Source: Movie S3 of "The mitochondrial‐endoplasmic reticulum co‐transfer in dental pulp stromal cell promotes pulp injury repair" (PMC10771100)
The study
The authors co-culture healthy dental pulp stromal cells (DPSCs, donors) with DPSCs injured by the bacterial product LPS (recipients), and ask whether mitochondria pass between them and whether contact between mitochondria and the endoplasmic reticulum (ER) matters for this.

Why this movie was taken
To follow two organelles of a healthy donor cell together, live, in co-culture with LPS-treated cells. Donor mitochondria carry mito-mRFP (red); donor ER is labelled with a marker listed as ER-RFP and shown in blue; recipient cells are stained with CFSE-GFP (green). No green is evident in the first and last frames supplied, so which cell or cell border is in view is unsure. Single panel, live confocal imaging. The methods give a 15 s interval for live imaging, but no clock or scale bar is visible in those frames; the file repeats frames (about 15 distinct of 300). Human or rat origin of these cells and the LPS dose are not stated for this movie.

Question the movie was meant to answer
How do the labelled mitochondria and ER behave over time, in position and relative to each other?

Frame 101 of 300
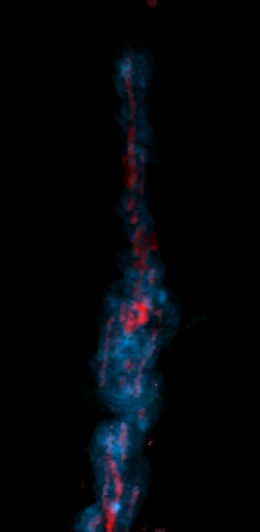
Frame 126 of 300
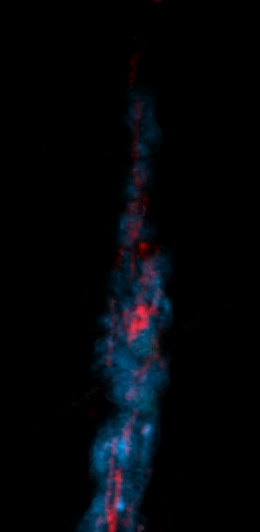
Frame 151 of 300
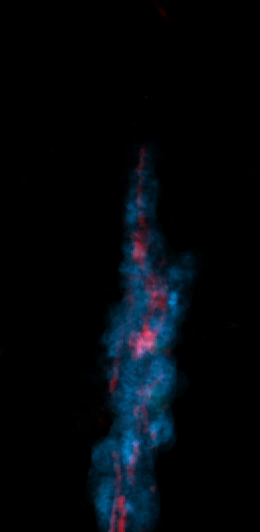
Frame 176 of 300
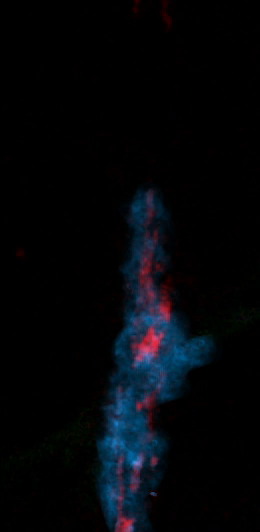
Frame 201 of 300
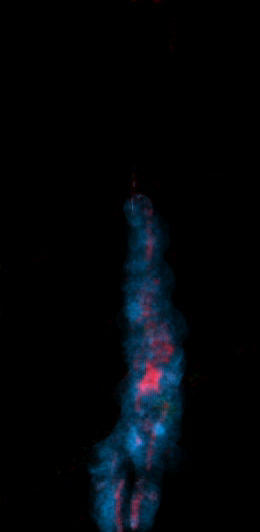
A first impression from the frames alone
ER enters bleb-like lobes while mitochondria stay in the core. Seen: rounded ER-labelled domes line the process from frame 101. The largest lobes hold ER but almost no mitochondria, and the earlier measurement put 28-33% of ER signal but only 6-23% of mitochondrial signal in the outer margin. Known: blebs fill with fluid cytoplasm under cortical pressure, and mitochondria are usually tied to microtubules. Inference: repeated blebbing may act as a size or anchoring filter that locally separates ER from mitochondria, cutting organelle contact exactly where the donor surface bulges outward. If so, membrane bulges would be poor routes for donating mitochondria unless their anchoring were released.

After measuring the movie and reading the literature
Most cell bulges hold ER but few mitochondria
In one dental pulp cell process filmed for 165 seconds, 12 of 19 sampled surface bulges were rich in ER signal and nearly empty of mitochondria, but one bulge carried mitochondria for four images in a row, so the separation is common rather than strict and its cause is untested.

Limits first. This is one cell process in one movie of twelve distinct images. There is no second ER-labelled movie, focal stack, cytosol label or cytoskeletal label, so cause cannot be tested.

The process moves down the field in 10 of 11 steps and its flanks carry rounded bulges that change between images. The first reader said ER fills the bulges while mitochondria stay in the core. In the two lobes named this is so: the tip at frame 176 and the basal lobe at frame 276 contain no mitochondrial pixels, against 27% and 21% in the cell, at any red threshold from 15 to 45 no more than 1%.

Thin edges hold little of anything, so each of 19 boxes was compared with cell pixels of the same depth and ER brightness. In 12 of 19, red was 8-31% of that expectation. Seven of 19 were not clearly depleted. Four of those are one right flank lobe that visibly holds a mitochondrial rod at frames 1, 26, 51 and 76. By the weaker random-placement test only 7 of 19 are in the lowest 5%, and automated thin-lobe masks show no depletion beyond chance, with an excess of mitochondria in frames 1-76. The boxes were chosen by eye and are not independent.

The pattern strengthens with time: the outer margin holds nearly equal shares of both organelles at first and 8-14.5% of mitochondria against about 25% of ER at the end. I could not show that ER arrives first. New ground is poor in mitochondria in 11 of 11 steps, but so is ground about to be lost in 10 of 11.

The most likely account is blebbing in which ER-bearing cytoplasm fills the bulges and long axial mitochondria mostly do not (inference, about 60%). A strict size filter is unlikely because one lobe admits mitochondria. Geometry, focal plane, and a blue label that reports general cytoplasm remain open. That bulges cut organelle contact or make poor routes for donating mitochondria is untested.

The paper prints the images in Fig. 3B and describes them as colocalisation and co-transfer, with correlation rising to about 0.95. Within the cell in this movie it stays at 0.21-0.38, though their raw data and region are unknown. ER flow into blebs is published in DLD1 cells (PMC7817837). What is left as new is the mitochondrial comparison, in a single process.

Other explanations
1. Geometry alone (sparse axial organelle, thin domes), about 20%. For: thin-rim null, only 7 of 19 boxes below 5% of placements, near-equal rim shares early. Against: matching depth and blue brightness leaves 12 of 19 boxes at 0.08-0.31. Eye-chosen boxes favour this result.
2. Mitochondria at another focal plane, about 15%. Single plane, so not excluded; rods in the same images are sharp beside empty lobes, and whole-frame red falls 8.6 to 1.9 partly as the process leaves view.
3. Blue reports general cytoplasm rather than ER: cannot be excluded. The lobes fill diffusely, and the Methods passages read do not describe the ER label or its spectral separation. Then the sorting would be cytoplasm versus mitochondria.
4. Threshold or bleaching, about 5%: thresholds 15-45 keep the named lobes at 0-0.01 while rods are found elsewhere.
5. Apoptotic or light-induced blebbing may cause the bulging; untested, and it would not change the sorting.

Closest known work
Nearest, opened: PMC7817837. In DLD1 cells Sec61b-labelled ER flows into expanding blebs through gaps in the cortex. Same: ER in blebs. Differs: carcinoma line; no mitochondrial comparison in the passages returned. Left as new: the paired mitochondrial view in one stromal cell process, including a bulge that does carry mitochondria.
PMC6391022 (not opened, abstract): cytoplasm flows into blebs of zebrafish germ cells; no organelle pair in the abstract.
PMC13226715 (opened in passages): live blebbing germ cells, no detectable mitochondrial transfer; no ER-mitochondria sorting in the passages read.
PMC3972681 (opened): review, ER and Golgi fragments in apoptotic blebs.
PMC10778383 (opened): vimentin and blebbing, no organelle result returned. PMC4210606 (opened): evolutionary theory, not relevant.
Search covers titles and abstracts only, so absence of a paired measurement is weak evidence.

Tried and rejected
Dropped: the claim that ER enters new ground ahead of mitochondria. Gained ground is red-poor in 11 of 11 steps, but lost ground is too in 10 of 11, with registration bias. Automated lobe masks were thin slivers, showed no depletion beyond the null, and showed excess mitochondria at frames 1-76. Red crosstalk was negligible (10th percentile of red/blue 0.00-0.03). Green in lobes is display colour. S1, S2 and S4 have no ER. Downward shifts alternate small and large (4, 44, 6, 42, 4, 22, 6, 36, 4, 24, 0 px), unexplained; no velocity is claimed.

